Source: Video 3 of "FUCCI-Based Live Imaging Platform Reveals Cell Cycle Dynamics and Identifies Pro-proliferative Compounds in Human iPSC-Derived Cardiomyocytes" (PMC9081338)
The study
The authors made a human induced pluripotent stem cell line (CRTD5, one TNNT2 allele targeted) carrying the FUCCI cell cycle reporter under the cardiomyocyte-specific TNNT2 promoter, differentiated it into cardiomyocytes, and used live imaging to follow the cell cycle of single cells.

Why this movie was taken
It is one of three example time-lapse recordings of single TNNT2-FUCCI cardiomyocytes. No drug treatment is mentioned for it. Single panel: grey is brightfield, with fluorescence overlaid. Red is mCherry-Cdt1 (nuclear, reports G0/G1); green is mVenus-Geminin (reports S/G2/M); both together look yellow (G1/S transition); just after M phase a nucleus can be colourless. Cells were seeded for imaging at Day 30 of differentiation and, per the methods, imaged every 20 min for 72 h on a Keyence widefield microscope; the file has 210 frames. No clock or scale bar is visible in the first and last frames, and the scale is not stated.

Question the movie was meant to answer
How do the reporter colours, the nuclei and the shape of a cardiomyocyte change over time, and what is the state of the cell at the end?

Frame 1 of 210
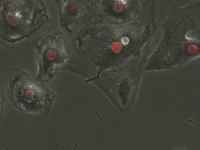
These are human iPSC-derived cardiomyocytes, about a month into differentiation, each carrying a cell cycle reporter that only cells with an active TNNT2 promoter make. The readout rests on timed protein destruction. In cycling cells generally, the Cdt1 fragment accumulates in G0/G1 and is degraded once S phase begins, while Geminin builds up through S/G2/M and is destroyed by APC/C as mitosis ends. A cardiomyocte that enters the cycle may divide, but it may also fail cytokinesis and become binucleate, or replicate its DNA without nuclear division. Following reporter, nuclei and cell outline together can separate these outcomes.

At the start nearly every labelled nucleus carries mCherry-Cdt1 alone, so the population sits in G0/G1; the reporter cannot tell resting cells from those about to enter S phase. One nucleus at the upper edge has a mixed tint, perhaps some mVenus-Geminin and an approach to S phase, though bright overlying material makes this uncertain. The close-up cell has one round, interphase nucleus and a thin sheet of cytoplasm reaching toward its neighbour. At the upper left two nuclei lie close together, possibly in one binucleate cell. The tapered cell bordering the open substrate shows no reporter and is probably a non-myocyte, or a myocyte with little TNNT2 activity.

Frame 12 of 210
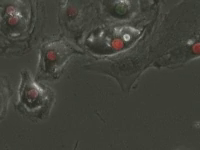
The cardiomyocyte at the upper edge enters S phase, which confirms that its earlier mixed tint was real reporter overlap at the G1/S transition. Its nucleus loses mCherry-Cdt1 within about two hours, by the 20 min interval, and then holds a dim mVenus-Geminin signal. So the Cdt1 fragment is being destroyed while Geminin survives, as expected once APC/C-Cdh1 is off; in other cycling cells, SCF-Skp2 removes the Cdt1 fragment used in the original reporter design (PMC10958192). The weak Geminin level fits early S phase, but does not predict division.

The central cardiomyocyte keeps bright mCherry-Cdt1 and a single round nucleus, so it remains in G0/G1. It pulls in its thin lower margin and tail-like process and thickens into a compact, lens-shaped body with a sharp edge. With Cdt1 still high, this is not mitotic rounding; actomyosin tension and loosened adhesions probably drive it. The unlabelled neighbour migrates at the same time: its dark, granular cell body leaves the tapered tip and moves up, by about two cardiomyocyte nuclear diameters, against that sharp edge, and its tip draws back behind it. Its passage may help to push the cardiomyocyte's thin margin back.

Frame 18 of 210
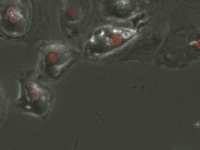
The central cardiomyocyte now appears to be leaving G1. Over about two hours its nucleus shifts from pure mCherry-Cdt1 toward a mixed, orange tint and dims somewhat, while the labelled neighbour to its left keeps a plain Cdt1 signal. This suggests that mVenus-Geminin is starting to accumulate as APC/C-Cdh1 is switched off, before Cdt1 has been cleared. The Geminin share is still small, so this is an approach to the G1/S transition, not established S phase. Its nucleus stays single and round, and the compact body narrows toward its contact at one end. The cardiomyocyte at the upper edge stays dimly Geminin-positive, consistent with continuing S phase.

The unlabelled neighbour is crawling past. Its granular body slides from below the cardiomyocyte to the far flank, while its tip holds for the first 40 minutes and is then lost within one 20 min interval, as in a migrating cell whose tensed rear adhesion gives way. Its margin straightens along the cardiomyocyte. The labelled cell on its far side develops a separate, rounded lamella.

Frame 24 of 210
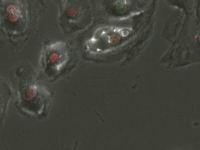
The central cardiomyocyte is now crossing from G1 into S phase. Its nucleus loses mCherry-Cdt1 steadily over about two hours, going from orange-tinted to a dim brownish mix, while the labelled neighbour to its left keeps its Cdt1 signal. This strengthens the earlier reading: Cdt1 destruction has probably begun as replication starts, with mVenus-Geminin surviving because APC/C-Cdh1 is off. Some Cdt1 remains, so the switch is incomplete, and the total signal is low because Geminin is still scarce. The nucleus stays single and round. At the upper edge, the S-phase cardiomyocyte's Geminin looks slightly stronger, consistent with progress through S/G2.

The unlabelled neighbour leaves. Its granular body moves up past the cardiomyocyte's far end in the first hour; its rear edge then lets go within one 20 min interval and keeps retracting toward the upper edge, so a strip of bare substrate opens between the cardiomyocyte and the labelled cell on the far side. Such directed travel with a snapping rear fits a motile non-myocyte. The thin, folded crescent now exposed around the compact body is therefore probably the cardiomyocyte's own skirt. The cardiomyocyte also withdraws its pointed end, which becomes blunt, without rounding up for mitosis.

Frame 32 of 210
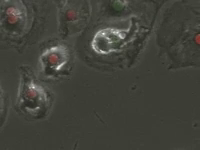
The central cardiomyocyte completes its switch into S phase. Its nucleus still holds the mixed signal one frame into the interval, then loses visible mCherry-Cdt1 within the next 40 minutes and keeps a dim mVenus-Geminin signal for the remaining time. This ends a nearly constant decline of about four and a half hours, probably as destruction outpaces new synthesis; SCF-Skp2 is the ligase that removes this kind of Cdt1 fragment in the original reporter design (PMC10958192), so the loss reports the ligase switch at G1/S and not DNA synthesis itself. Geminin does not clearly rise afterwards, which fits early S phase, and the single nucleus shows no sign of mitosis. At the upper edge, the cardiomyocyte that entered S phase earlier has brighter Geminin, as expected if APC/C remains off and the reporter accumulates.

The central cell's blunt end contracts into a smooth, rounded contour while its opposite end stays drawn out, so cortical tension is probably reshaping it without mitotic rounding. Its own thin skirt becomes coarse and granular and broadens toward open substrate. The labelled cell on the far side spreads into the strip that the unlabelled cell vacated, narrowing the gap, as free edges commonly do once a neighbour leaves.

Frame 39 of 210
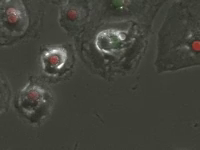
The central cardiomyocyte stays in S phase while it loosens its compact shape and probably spreads again. Its nucleus holds mVenus-Geminin without mCherry-Cdt1, slightly more strongly than before, as expected while APC/C stays off; the signal is still dim and the nucleus shows no mitotic change. From about midway, the body's sharp lower edge breaks up and coarse, granular folds extend into its thin skirt, which pushes a ruffled, pointed margin toward open substrate. This fits lower cortical tension with new adhesion, on ground left free since the unlabelled neighbour moved away. The cardiomyocyte at the upper edge remains Geminin-positive.

The Cdt1-positive neighbours remodel too, without leaving G0/G1. The far-left cell retracts its pointed process within about 40 minutes and becomes rounder, whereas the cell beside it extends a thin lamella toward the sheet more slowly. Such motility therefore does not require S-phase entry.

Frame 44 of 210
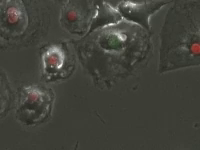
The cardiomyocyte at the upper edge enters mitosis and now appears to be dividing, about 11 hours after it entered S phase. Its nuclear mVenus-Geminin falls almost to nothing within one 20 min interval, probably through nuclear envelope breakdown followed by APC/C-driven destruction. The body then thickens and pulls its margins in, opening gaps beside its neighbours. By the end a bright cleft separates two thick masses, neither showing reporter. This fits a cleavage furrow and the colourless window just after M phase. The chromosomes are not visible and the cell is partly out of view, so completed abscission remains unproven.

The central cardiomyocyte remains in S/G2: its Geminin brightens steadily in a single, intact nucleus. Its compact rim fades as it flattens, and its upper margin bows into the space its neighbour vacated. The granular skirt now looks continuous with the cytoplasm around this nucleus, which confirms that it is this cell's own spread cytoplasm. The Cdt1-positive cells stay in G0/G1.

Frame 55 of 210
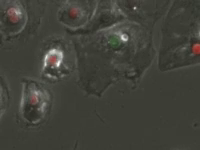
The central cardiomyocyte continues through S/G2 while spreading into a broad, thin sheet. mVenus-Geminin grows stronger in its single round nucleus, as expected while APC/C stays off. It is now about 9-10 hours past S-phase entry, a little short of the 11 hours at which the upper-edge cell reached mitosis, and shows neither rounding nor nuclear breakdown. Its lamella advances over open substrate mainly in the first 80 minutes, then slows; the front becomes scalloped between pointed corners, probably adhesions holding against contractile tension. Its sides meet the neighbours, so cycle progression here accompanies spreading and renewed contact.

At the upper edge, the thick masses flatten and their bright cleft disappears within 40 minutes, consistent with daughters respreading after mitosis. A faint tint in one may be returning mCherry-Cdt1, but separation remains unproven. The other labelled cells stay in G0/G1, and the far-left cell elongates. At the upper left, two touching Cdt1-positive nuclei share one cell outline, strengthening the binucleate reading.

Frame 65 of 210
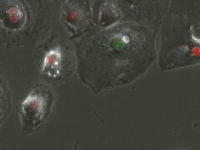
The dividing cardiomyocyte's progeny at the upper edge are returning to G1. A dim mCherry-Cdt1 nucleus becomes visible in the cell just above the central cardiomyocyte late in the interval, while a second faint nucleus lies farther along the edge. Cdt1 reporter must be remade after mitosis, so a colourless delay of several hours is plausible. Two well-separated nuclei favour two daughter cells over one binucleate cell, although their shared origin is inferred and abscission is still not proven.

The central cardiomyocyte stays in S/G2, now about 13 hours after losing Cdt1 and so already later than the upper-edge cell at its mitosis. Its strong mVenus-Geminin has levelled off, its nucleus keeps its size and slightly oval shape, and it shows no mitotic rounding. Its front first pushes out a pointed corner, then partly withdraws it as the scalloped margin fills in, probably as adhesions turn over.

The far-left cell drops its straight-edged corner within about an hour and extends a thin lamella toward its neighbour. Both cells keep Cdt1 and remain in G0/G1.

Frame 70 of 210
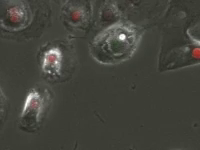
The central cardiomyocyte abruptly gives up its spread shape, probably to round up for mitosis, about 14 hours after S-phase entry. It holds its broad sheet with little change for an hour, then pulls in most of its free margin within one 20 min interval and becomes a thick, folded oval by the next. Thin strands left toward its neighbours look like retraction fibres. In dividing cells generally, adhesion disassembly and rising cortical tension drive such rounding.

Unlike its compaction in G1, this contraction coincides with an abrupt fall in nuclear mVenus-Geminin, leaving a smaller, ill-defined signal. Nuclear envelope breakdown could disperse the reporter and APC/C then begin destroying it, but thickening or defocus could also dim it. Because no chromosomes or furrow are visible, mitosis is likely but unproven, and a stress-induced collapse remains possible.

The Cdt1-positive neighbours stay in G0/G1, so the response is confined to the Geminin-positive cell; the presumed daughter above keeps only dim Cdt1.

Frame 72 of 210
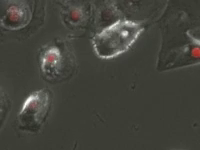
The central cardiomyocyte probably passes through mid-mitosis into anaphase here. It keeps a dim, diffuse mVenus-Geminin patch for the first 20 minutes, then loses it by the next frame. The earlier sharp fall may therefore have been mainly reporter spreading through the cell after nuclear envelope breakdown, with this final loss marking APC/C-driven destruction around anaphase. The upper-edge cell also lost its Geminin within a single 20 min interval.

The cell meanwhile tightens from a folded oval into a smaller, thicker body with a sharp, beaded rim, as expected if cortical tension is still rising; the beads are probably small blebs or the roots of retraction fibres. It stays anchored at its pointed end toward the upper neighbours. Its coherent outline makes a stress-induced collapse less likely, but does not exclude it, because no chromosomes or furrow can be seen. One or two daughters remain possible.

The Cdt1-positive neighbours stay in G0/G1, and the far-left one broadens slightly.

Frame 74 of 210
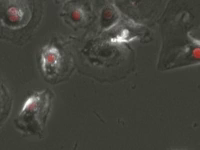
The central cardiomyocyte leaves mitosis and respreads, still in the colourless window after Geminin destruction and before Cdt1 reporter builds up again. Within 20 minutes the beaded rim gives way along the side facing open substrate, and a thin lamella flows out. By 40 minutes this part is a broad, flat sheet with a darker oval centre, possibly a re-forming nucleus. In dividing cells generally, falling Cdk1 activity lets cortical tension drop and adhesions rebuild. Such prompt recovery makes the stress-induced collapse considered earlier unlikely.

Cytokinesis may be under way too. The remaining rim kinks inward at 20 minutes, then condenses into a bright ridge between the large sheet and a smaller portion toward the upper neighbours. This resembles the cleft in the upper-edge cell and could be a furrow, but a fold or the adjacent bright body could also explain it. Without visible reporter, two nuclei or two cells remain unproven.

The presumed daughter above shows somewhat clearer Cdt1, supporting its return to G1; the other labelled cells stay in G0/G1.

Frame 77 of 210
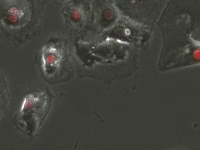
The central cardiomyocyte continues to respread after mitosis, and both sides of the bright ridge flatten, so a furrow probably formed here, though nothing yet shows that it finished. In the first 20 minutes the glare around the ridge shrinks to a narrow line and a thin, dark, flat area opens between it and the upper neighbours, while the larger part keeps its broad lamella. Over the next 40 minutes the ridge persists and the shape changes little, so cortical relaxation is fast and is followed by slower settling. The two parts stay broadly apposed: no gap opens and no narrow intercellular bridge appears, as commonly seen when daughters pull apart. Two daughters pressed together, a furrow that stopped part-way and a contracted fold all remain possible, and a midbody cannot be identified.

The larger part gains granular folds and spreads toward the left neighbour; the dark oval seen earlier blends into this texture, weakening its reading as a nucleus. Neither part shows reporter, as expected before new Cdt1 accumulates, so one or two nuclei cannot yet be distinguished. The labelled neighbours remain in G0/G1.

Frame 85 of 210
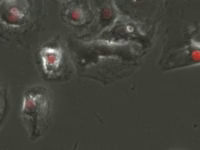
The central cardiomyocyte settles into early interphase after mitosis, with adhesion and flattening replacing the fast shape change. Within the first hour the beads and granules in its thick part fade and the sharp ridge softens into a broader band, while the sheet extends along the upper neighbours toward the left-hand cell. Contractile cortex is probably relaxing as new adhesions take load. The free margin is fairly smooth midway, then draws out a point again, so local traction continues.

The ridge persists as a boundary between two flattened parts. It could be the contact of two daughters, an unfinished furrow or a fold. About four hours after Geminin loss, a very faint reddish tint may be appearing on each side of the ridge, near the limit of detection. If it strengthens into two spots, Cdt1 is returning to two nuclei; the upper-edge progeny took a similarly long time.

The neighbours keep Cdt1 and stay in G0/G1. The far-left cell loses its corners and becomes a smoother oval.

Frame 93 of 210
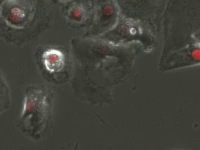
The central cardiomyocyte returns to G1 after mitosis with two separate nuclei. mCherry-Cdt1 becomes visible in the broad sheet over the second half of the interval, and the second signal, across the upper ridge beside the small bright body, also becomes easier to see. About seven hours after Geminin loss, both remain dim, as expected while the reporter is remade. The earlier doubtful tint was therefore probably real. The nuclei lie more than two nuclear diameters apart with the ridge between them, so chromosome segregation and nuclear division succeeded. Two nuclei do not settle the fate of the cytoplasm: this arrangement fits two apposed daughters, but also one binucleate cell whose furrow stopped part-way.

The larger part keeps spreading: its lower fold breaks up, its lamella pushes farther onto open substrate, and its right-hand side draws in. New adhesions are probably carrying cortical tension in that direction. The daughter above, from the earlier division, gains clearer Cdt1.

The left neighbour condenses its thick body into a rounded mound within a thin skirt. It keeps Cdt1, so this is probably G0/G1 contractile remodelling, not mitotic rounding.

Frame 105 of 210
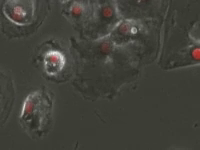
The two nuclei born from the central cardiomyocyte's mitosis are now clearly in G1. Over four hours mCherry-Cdt1 builds up gradually in both, and by about 11 hours after Geminin loss each is a distinct, round interphase nucleus, though still dimmer than most neighbours. That both regain Cdt1 shows the TNNT2 promoter remains active in both.

The surrounding cytoplasm spreads in step. Its free margin first broadens into an arc; then, in the last 40 minutes, the folded right-hand edge flattens and the sheet reaches its right-hand neighbour. As it thins, the ridge between the nuclei fades to a faint granular band. This weakens the case for two daughters, since the boundary is dissolving and not sharpening, but a flat cell-cell contact is hard to see in brightfield, so both outcomes remain possible.

The left neighbour stays mounded and Cdt1-positive for hours while its thin skirt shifts, supporting G0/G1 contraction over mitotic rounding. The far-left cell briefly draws out a point, then rounds it off.

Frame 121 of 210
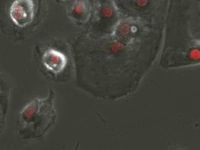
The two nuclei from the central mitosis move deeper into G1 and come closer together, which shifts the balance toward one binucleate cell. mCherry-Cdt1 strengthens in both over about five hours, with no mVenus-Geminin. The lower nucleus migrates toward its partner, mostly in the second half, cutting their spacing by about a third and ending in the zone of the former ridge, slightly lobed. The ridge breaks into granular patches, and no continuous border is visible between the nuclei. Microtubule motors may be drawing them toward a shared cell centre, as in other binucleate cells; two thin, overlapping daughters remain possible.

The scalloped free margin becomes a smooth arc within about three hours and then holds, probably as protrusion and cortical tension balance. An upper neighbour pulls in and rounds, opening a gap beside this sheet. At the upper edge another Cdt1-positive nucleus comes into view, probably the other product of the earlier division there.

The far-left cell loses its thick edge and extends a pointed process while staying in G0/G1; the left neighbour remains mounded and Cdt1-positive.

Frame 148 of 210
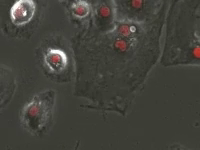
The central pair of nuclei stays in G1, and the case for one binucleate cardiomyocyte strengthens. Over about nine hours the nuclei draw together a little more, and mCherry-Cdt1 in the initially dimmer upper one rises to nearly match its partner. Both therefore remain in one phase about 25 hours after Geminin loss, with no sign of S-phase re-entry. They sit side by side in one broad sheet with no visible border, but two thin overlapping cells are not excluded. The lower nucleus stays notched, which could reflect local squeezing or imperfect reassembly after mitosis.

The margin's balance was temporary: within about 80 minutes a thin tongue pushes onto open substrate. It then advances little, while its front breaks into spikes, broadens sideways and ends as a taut, pointed edge, probably as adhesions turn over under tension. The left neighbour keeps its mound, shifting skirt and Cdt1, so contraction this long-lasting is clearly not mitotic.

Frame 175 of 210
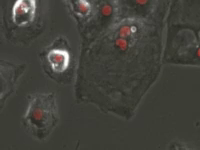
The two sister nuclei stay in G1 and end up touching, which again favours one binucleate cardiomyocyte. They remain close but separate for most of these nine hours, then close the last gap in roughly the final 80 minutes. Microtubule-based centring or cytoplasmic flow could bring them together. Both keep mCherry-Cdt1 without visible mVenus-Geminin about 34 hours after mitosis, more than twice the cell's earlier S-to-M time, so a prolonged G1 or exit to G0 is possible, but the reporter cannot separate them. The lower nucleus stays lobed, so its notch is persistent. No border is visible between the nuclei, though overlapping cells remain possible.

The free margin changes shape without advancing much: the spiked tongue widens into a blunt front with two corners within three hours, then tapers to one point again as the edges pull straight, probably by adhesion turnover under tension. The left neighbour stays mounded in G0/G1 while its skirt shrinks and draws out a small upper point; the far-left cell flattens.

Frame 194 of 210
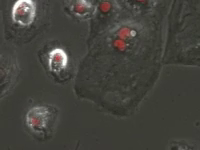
The central pair of nuclei remains arrested or paused in G0/G1. Both keep mCherry-Cdt1 without visible mVenus-Geminin about 40 hours after mitosis. They stay touching for the whole six hours, so their meeting was no brief crossing. This lasting association fits a binucleate cardiomyocyte, perhaps held by its microtubules and perinuclear cytoskeleton, though it cannot prove failed cytokinesis. The lower nucleus keeps its lobes.

The shared sheet keeps remodelling under tension. Its point blunts within about two hours, partly re-forms, then ends as a broad, thin front. From about two hours, its upper-left shoulder also retreats, leaving a concave edge and open substrate below an upper neighbour, probably as adhesions release there.

The far-left cell reverses its recent flattening: it pulls in its corners over about two hours and becomes compact, with its nucleus off-centre. The left neighbour narrows its mound, and granular folds emerge at its base. Both stay Cdt1-positive, so these contractions are not mitotic.

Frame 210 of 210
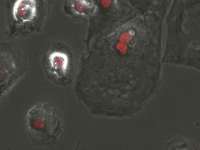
The central cardiomyocyte ends the movie in G0/G1, most likely as one binucleate cell. Its two nuclei keep mCherry-Cdt1 without visible mVenus-Geminin about 46 hours after mitosis, and still touch, the lower one lobed. They shift together slightly deeper into the sheet, as expected if one cytoskeleton positions both. A thin oblique line becomes clear above them by the end; if it is the border or overlap with the upper neighbour, both nuclei lie on the same side of it, though it could be a fold. Cytokinesis therefore probably failed or its furrow regressed, but membrane or midbody labelling would be needed to prove this. Permanent exit also remains untested.

The sheet's front rounds into an arc within about 100 minutes, then ends flatter between blunt corners. Its retreated left shoulder partly refills, so that withdrawal was reversible adhesion turnover. The far-left cell respreads within about three hours, while the left neighbour stays mounded; both remain Cdt1-positive.

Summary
The TNNT2 promoter supplies both reporters in cardiomyocytes, and timed destruction makes them a clock: Cdt1 is lost as S phase begins, Geminin as mitosis ends. Times assume 20 min per frame.

The central cardiomyocyte began with one mCherry-Cdt1 nucleus. It compacted by about 4 h, while an unlabelled, probably non-myocyte cell crawled along its edge and left at about 7 h. It took on a mixed reporter signal at 5.5-8 h and retained only mVenus-Geminin from about 8.5 h. It respread during S/G2 while Geminin rose. At about 23 h it contracted abruptly, probably rounding for mitosis. Geminin was gone by 23.7 h, and the cell respread by 24.3 h.

Faint Cdt1 returned from about 28 h, and two G1 nuclei were clear by 35 h. They converged, touched by 58 h and stayed together until the end, near 70 h. An upper-edge cardiomyocyte entered S phase at about 2 h and probably divided at 13-14 h; Cdt1 in its presumed progeny was visible by 21 h. Other followed labelled neighbours stayed Cdt1-positive while repeatedly changing shape.

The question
The movie answers the question partly. Reporter order and nuclear number are clear: Cdt1 alone (frame 1), mixed signal (18-24), Geminin alone (from 27; shown at 32 and 39), colourless after M phase (72-77), then Cdt1 in two nuclei (93-210). Shape runs from compact before S phase, to spread in S/G2, contracted in mitosis (70-72), then broad and flat.

At the end the cell is in G0/G1, most likely binucleate: two touching nuclei lie in one sheet without a visible border between them (frame 210). A transient ridge (74-105) marks a probable furrow, but no gap or narrow bridge ever opened. In the same study's recording of a cardiomyocyte undergoing cytokinesis (Supplementary Movie 2), the halves pinch to a thin bridge and still show a border about 10 h later. Failed or regressed cytokinesis is therefore likely but unproven. Chromosomes and membranes are unseen, and G0 cannot be separated from G1.

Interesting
First, the ridge faded over the 15 h after mitosis, while the nuclei converged for more than a day, fastest as the ridge broke up (105-121). The furrow may have regressed late, with microtubules then gathering the nuclei. I am moderately confident in binucleation, less in this mechanism. Membrane, midbody and tubulin reporters, or dye transfer between the two halves, would test it.

Second, the lower nucleus became lobed after mitosis and stayed so. Missegregated chromosomes, faulty envelope reassembly or local squeezing could explain this, and failed division may share the first cause. The persistent shape is clear, but its cause is a guess. Histone imaging through mitosis, followed by lamin staining and centromere FISH, would distinguish them.

Third, the central cell compacted before S phase, then spread while Geminin rose. Adhesion and cycle state may be coupled, but Cdt1-positive neighbours also mounded without cycling, so compaction is not sufficient. The unlabelled cell is another explanation: compaction began as it slid against the cardiomyocyte's edge, and spreading followed its departure by a few hours. One cell cannot separate these. Tracking many cells, with and without such contacts, plus mild myosin inhibition or patterned adhesion, would test whether shape affects S-phase entry.

